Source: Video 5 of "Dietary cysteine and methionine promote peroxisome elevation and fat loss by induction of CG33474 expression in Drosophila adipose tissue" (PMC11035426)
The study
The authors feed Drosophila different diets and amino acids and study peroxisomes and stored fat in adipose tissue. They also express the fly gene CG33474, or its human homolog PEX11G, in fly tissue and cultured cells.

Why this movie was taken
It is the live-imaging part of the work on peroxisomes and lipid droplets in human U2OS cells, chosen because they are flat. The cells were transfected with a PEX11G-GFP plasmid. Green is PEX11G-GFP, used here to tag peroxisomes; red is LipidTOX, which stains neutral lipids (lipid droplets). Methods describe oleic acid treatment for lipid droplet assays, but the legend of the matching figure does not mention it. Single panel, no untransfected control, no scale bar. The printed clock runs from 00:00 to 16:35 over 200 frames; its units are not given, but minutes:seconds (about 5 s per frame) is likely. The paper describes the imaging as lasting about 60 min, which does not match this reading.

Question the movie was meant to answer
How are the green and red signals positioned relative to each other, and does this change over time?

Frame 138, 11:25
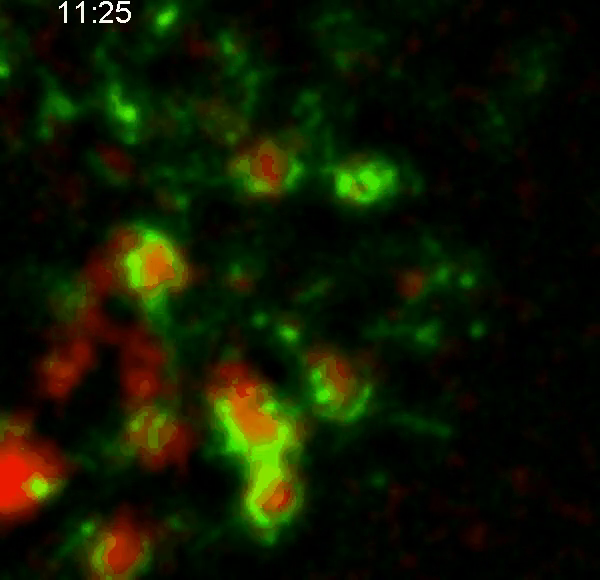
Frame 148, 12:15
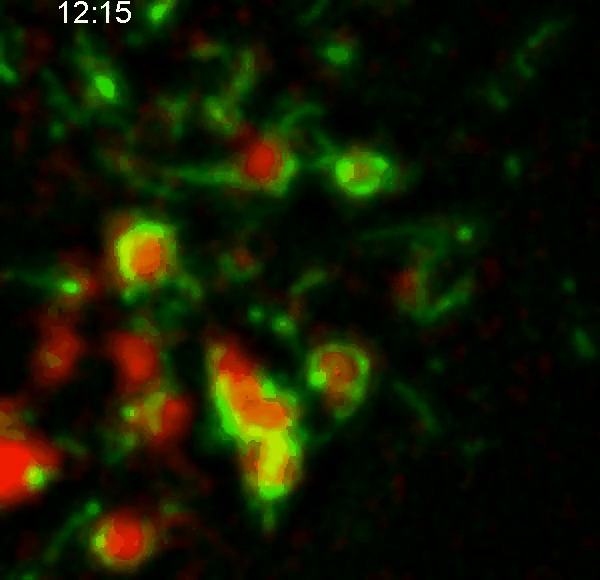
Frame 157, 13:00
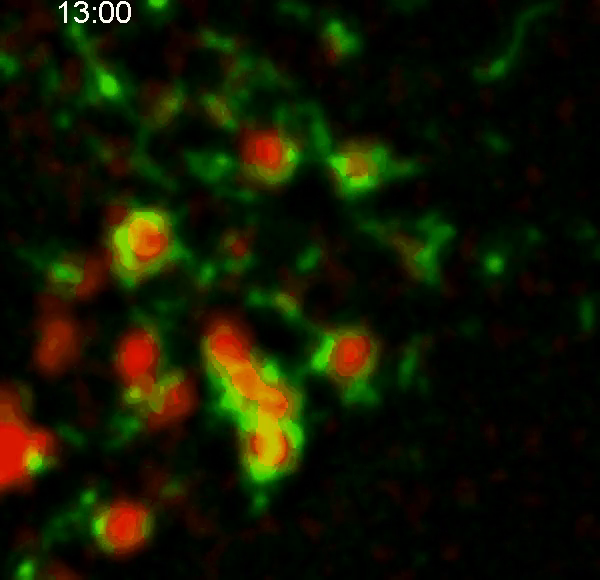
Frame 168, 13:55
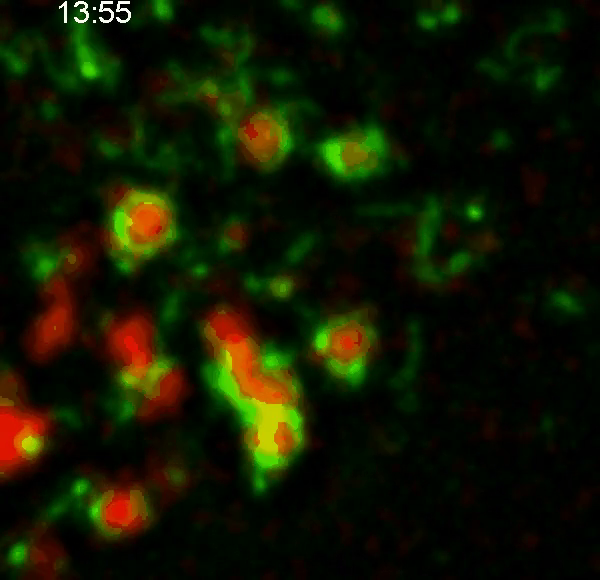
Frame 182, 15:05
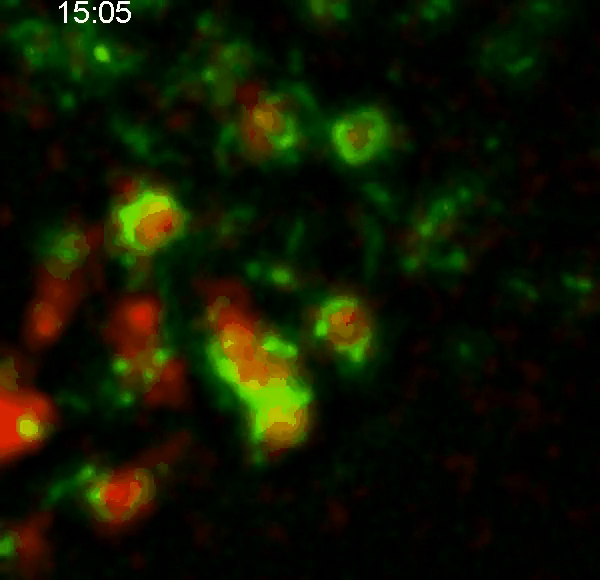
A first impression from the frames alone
Inverted geometry: a PEX11G-rich centre with lipid on both sides. Seen: elsewhere PEX11G forms rims around lipid cores, but between about 12:15 and 13:55 the lower cluster droplet often shows the reverse. A PEX11G-rich stripe or core lies centrally, with LipidTOX on both flanks; at 13:00 the lipid looks like a partial ring around it. Established: in yeast, peroxisomal protrusions into lipid bodies (pexopodia) have been described. Inference: membrane may indent or enter the droplet, or wedge between two small droplets. A strip of coat lying over the droplet could look the same in one plane, so my earlier reading as rocking remains possible.

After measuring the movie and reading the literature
Peroxisome strip passes over a fat droplet
In one fat droplet, what looked like peroxisome membrane at the centre is best explained as a strip on the droplet's surface, seen first at the edge, then across the face, then at the edge again, because no gap in the fat signal could be found beneath it.

The decisive test, a z-series, is not available. What follows rests on one event in one droplet of a compressed, single-plane movie.

The first reader saw a droplet that seemed turned inside out: peroxisome membrane in the middle, lipid on both sides. Half of this is real. A bright PEX11G-GFP stripe does run down the lower droplet, joined above to the green band between the two cluster droplets and below to the rim. It is central in 21 of 21 frames from 148 to 168; a second test agrees in 20 of 21, against 1 of 32 before and 3 of 25 after.

The other half was not found. LipidTOX alone shows an unbroken body with its plateau under the stripe. Median red at the stripe is 1.02 times the weaker flank, and 0 of 21 frames fall below 0.9. The reddish flanks arise in the merge, where extra green turns the middle yellow. The method does see a gap where there is one: between the two cluster droplets red falls to roughly half. Artificial dips of 30-50% were recovered, about 20% was marginal and 10% was lost.

Position over time suggests the cause. The brightest green was on the left rim before frame 142, then at the centre, then from frame 176 on the left rim again, while the red body kept its width and nearly its brightness. A strip of coat on a largely intact droplet, turned or slid to be seen face-on, fits this. That it is the same strip, that it lies above or below, and what moved, are inferred.

Against this reading, red is 6% flatter in the stripe phase, and the 13:00 frame has a 5% central dip. Frames appear reduced to few colours, which could produce both, so a shallow groove is not excluded. Four other droplets show only brief stripes (at most 7 frames running), none of 109 such frames with a red dip below 0.9; one droplet had an isolated low red centre (0.79) that I did not follow up.

The source paper shows PEX11G and PMP70 rings and sheets around round droplets (Fig. 7e) and uses this movie only for lasting association. Surface peroxisomes on droplets are also known in adipocytes (PMC6989686). Yeast pexopodia that enter droplets (PMC9612070) are not demonstrated here. I judge the inverted geometry a merge effect over an already reported coat.

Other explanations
1. Shallow groove below detection (under about 20% red loss). For: 6% flattening, 5% dip at 13:00; about 10% green bleed could hide a little more. Against: red centre and width nearly unchanged; palette artefact is of that size. About 10%.
2. Deep insertion (pexopodium-like) or membrane dividing the droplet. For: merged appearance, two green-poor lobes. Against: no red dip below 0.9 in 21 of 21 frames, while 30-50% dips are detectable; full return to a rim. About 3%.
3. Wedge between two small droplets. For: two lobes; a true gap nearby holds green. Against: the true gap shows a clear red loss, this does not; one red body of constant width before, during and after. About 3%.
4. Stripe made wholly by compression. Against: present in 20-21 of 21 distinct frames by two tests. About 2%. The apparent lipid flanks, however, are an effect of the merge.

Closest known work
Nearest: PMC11035426 (source, opened), Fig. 7e: PEX11G/PMP70 coat on droplets in U2OS cells. Left over as new: only that in one droplet a strip of this coat is seen across the face for a while, a change of view rather than a new arrangement.
PMC6989686 (opened): 3D-SIM, peroxisomes abundantly surround droplet surfaces in isoproterenol-treated adipocytes, with live translocation; same surface position, different cells, no PEX11G.
PMC9612070 (opened): model summarising Binns et al. on yeast pexopodia and 'gnarls' entering the droplet core; the proposed geometry, but this movie shows no displaced lipid.
PMC12238565 (opened): yeast Pex3 overexpression, peroxisome clusters surrounded by droplets by CLEM tomography; a true reversed arrangement, unlike this one.
PMC7718247 (abstract opening only): intralumenal peroxisome vesicles in Arabidopsis; different geometry.

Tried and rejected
Red dip frame by frame, in the registered average and against the rim phases: nothing beyond 6%. Luma/chroma split: flanks are in Cr and ratio only. Repeated frames: none. Same stripe in four other droplets: brief only, without red dip in 109 stripe frames; a 0.79 red minimum in one droplet at an unspecified frame was not followed up. Dotted droplet faces in Video 4: clipped, thresholded renderings, and control Video 3 has overlapping spots, so not used. Frame 131 mistracked and excluded in a check.

